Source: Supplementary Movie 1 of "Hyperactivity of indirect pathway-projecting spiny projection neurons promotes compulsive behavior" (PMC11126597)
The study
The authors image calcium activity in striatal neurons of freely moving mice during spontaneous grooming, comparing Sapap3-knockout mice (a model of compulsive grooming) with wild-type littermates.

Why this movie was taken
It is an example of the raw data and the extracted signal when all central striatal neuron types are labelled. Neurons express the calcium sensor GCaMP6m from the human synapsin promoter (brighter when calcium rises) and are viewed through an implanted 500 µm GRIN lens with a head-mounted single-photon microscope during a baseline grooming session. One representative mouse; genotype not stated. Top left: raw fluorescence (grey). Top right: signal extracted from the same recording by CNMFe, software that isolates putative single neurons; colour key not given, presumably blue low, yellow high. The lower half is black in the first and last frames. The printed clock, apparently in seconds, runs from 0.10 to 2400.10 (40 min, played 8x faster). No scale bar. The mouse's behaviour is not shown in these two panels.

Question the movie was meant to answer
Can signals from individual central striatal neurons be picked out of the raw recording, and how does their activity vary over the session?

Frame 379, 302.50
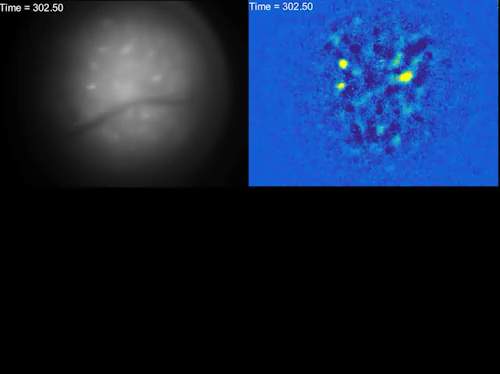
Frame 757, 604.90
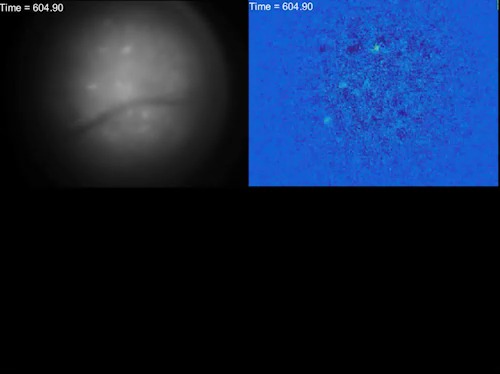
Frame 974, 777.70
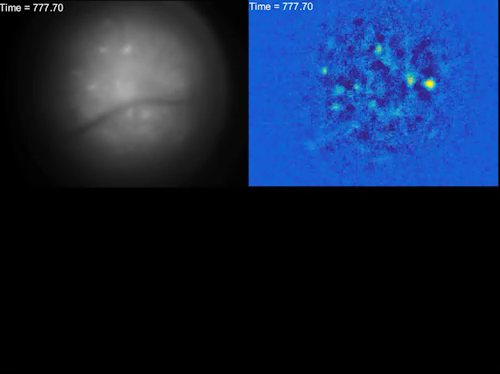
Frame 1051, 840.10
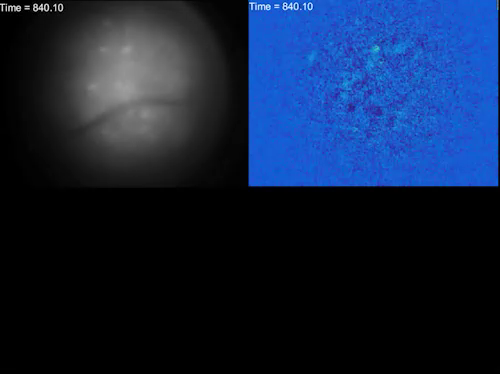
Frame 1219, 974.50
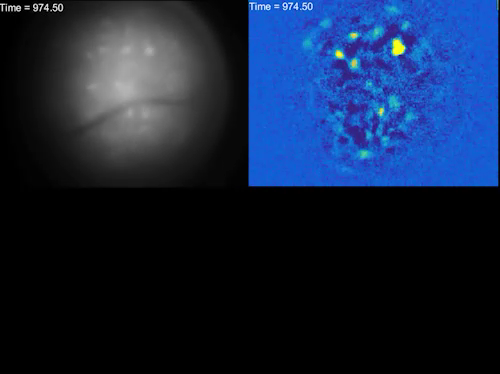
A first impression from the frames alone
One neuron fires in repeated bouts at a far higher duty than any other source, on its own schedule. Seen: this soma was strong in about 33% of samples, against 8% or less for any other source. It fired in over sixty bouts, with dense spells at 999-1056 s, 2165-2194 s and 2333-2362 s. It can be alone (345.7, 619, 753.7, 1646.5 s), can join surges (1723, 1790, 2362 s) or can miss them (1248, 1521, 1862 s), and its raw glow follows the extracted signal. Its extracted footprint is large and elongated horizontally. Established: spiny projection neurons are usually silent, while several interneuron classes fire at high duty, and the synapsin promoter labels both. Inference: it may be an interneuron, or a spiny neuron with unusually persistent input or a bursting state. Damage or sensor overexpression near the lens is less likely, because it repeatedly returns to baseline. The type is unknown.

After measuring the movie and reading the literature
The busiest cell looks busier than it is
One striatal cell looks active a third of the time, partly because it is very bright, fades slowly and is shown on a clipped scale; once corrected it is still the most active cell in its field, about two and a half times the typical one, but within a long tail also known from identified projection neurons.

First, what cannot be tested. The movie gives no cell identity, no behaviour, one sample per 4.8 s and no second hSyn mouse. What this cell is remains open.

What is seen is one cell left of centre that flashes 68 times in 40 minutes in raw fluorescence, at a fixed position and as one source: its halves co-vary at r=0.94. All ten moments named by the first reader check.

Its 33% duty is inflated. The colour panel clips, so a cell counts as on above a fixed level. This cell reaches 72 grey levels, the next 28, and a third of a large transient remains after 4.8 s against 0-24% elsewhere. Among 27 other bright cells, clipped duty follows brightness (rho 0.63), while duty on each cell's own scale does not (rho 0.007).

But the lead is not only display, which goes against my first reading. Rescaled to the next-brightest level it would still be on 22.8%, or 16.2% with decay removed, against 4.8-8.6% for three real cells near that brightness. With signal-to-noise matched cell by cell, 0 of 27 others in this field, 0 of 7 in the A2a movie and 0 of 9 in the striatopallidal movie reach it on any of four measures. Its event count is about 2.4 times the field median. The margin over the runner-up is modest: 12.2% against 9.8% here, and 11.3% in the striatopallidal movie. The D1 movie has no cell bright enough.

Its schedule is unrelated to the population, but 1 other of 28 bright cells is equally unrelated, and the hint of opposition comes from its silence in the first 150 s.

The best account is the top of an ordinary long tail, made more striking by brightness and fade (about 65%). The source paper's Supplementary Fig. 10f shows a long tail of event rates among individual striatopallidal projection neurons, by eye to about eight times the median. The metrics differ, so it shows that such tails exist, not that this cell belongs to one. High sensor level or focus as the cause of brightness is inference, and small events fade faster, so slow clearance is unproven.

An interneuron stays possible (about 22%). Footprint area is ordinary; the silent start does not favour a tonic type; cholinergic imaging shows collective bursts.

The paper uses this movie as an example only. Figs 1, 2, 3, 5, S1, S2 and S10 were viewed; none shows this cell. The nearest opened study, PMC11057506, images mixed striatal neurons with low correlations. One example cell is all that is new.

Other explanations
1. Interneuron (cholinergic, low-threshold-spiking or fast-spiking), about 22%. For: top event count, 0 of 43 bright reference cells match it; near-zero population coupling; hSyn labels all neuron types; elongated profile. Against: 1 other of 28 bright cells is equally uncoupled; ordinary footprint area; silent first 150 s and flat inter-event baseline are unlike a tonic pacemaker; tonic firing is reported as not visible in cholinergic-cell imaging, where only bursts show (PMC6338468); event rates of targeted projection neurons have long tails. Untested: identity.

2. Projection neuron in a special persistent or bursting state, beyond the ordinary tail, about 8%. For: residual excess. Against: nothing shows a distinct state; bursts cannot be resolved at 4.8 s and behaviour is not shown.

3. Two cells merged, about 4%. For: minor left-right component, about 2% of local variance. Against: first component 78%; halves co-vary at r=0.94, ratio quartiles 0.67-0.85, 65 samples.

4. Pure display, extraction or motion artefact, about 1%. For: panel is clipped and compressed. Against: raw fluorescence shows the same fixed-position events, adjacent samples are never identical, and the lead survives matching.

High sensor expression is a possible cause within the leading account. The first reader's return-to-baseline argument does not exclude it.

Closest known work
Nearest opened paper: PMC11057506 (passages). Microendoscopic imaging in freely moving mice of about 60% projection neurons and 30% GABAergic interneurons, mostly parvalbumin. Same: mixed striatal types, low pairwise correlations. Differs: no high-activity outlier singled out in the passages read. Left as new: only this one example cell.

PMC11126597, the source (opened): Fig. S10f already shows a long tail of event rates in individual striatopallidal projection neurons.

PMC6338468 (passages): cholinergic interneurons through a GRIN lens; synchronous, slowly decaying bursts. Differs: collective rather than solitary.

PMC6586681 (passages): fast-spiking interneurons imaged in PV-Cre mice, 2-11 cells per mouse. Differs: known type, task-aligned.

PMC5639933 (passages): lognormal-like rates or excitability in many brain areas including striatum. Same principle; electrophysiology and model.

PMC11156588 (passages): parvalbumin interneurons and grooming in Sapap3 knockouts; no comparable single-cell imaging in passages read.

PMC5904127 (abstract only): GCaMP can perturb calcium dynamics; bears only on the expression idea.

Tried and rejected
- My own first reading, that the gap nearly closes once brightness is corrected: rejected in part. At exact signal-to-noise matching the cell stays first (0 of 43), and rescaled to the next-brightest level it is still on 22.8%. The earlier noise-matching overshot and is replaced by; the first attempt at that test crashed part-way.
- Weakening the excess: two of five cells nearest 20 grey levels, by the fixed-level count, were at or below the others but one reached 19.2%, above the target rescaled to 20 (16.4%); this cell falls outside the signal-to-noise cut, so noise or baseline drift may contribute (inference).
- Regular pacemaker rhythm: interval CV about 0.63, field minimum 0.57, and sampling imposes a dead time.
- Active avoidance of surges: r=-0.004 after the first 150 s.
- Two alternating cells; splice, display or motion artefact.
- Full-rate kinetics: not available.

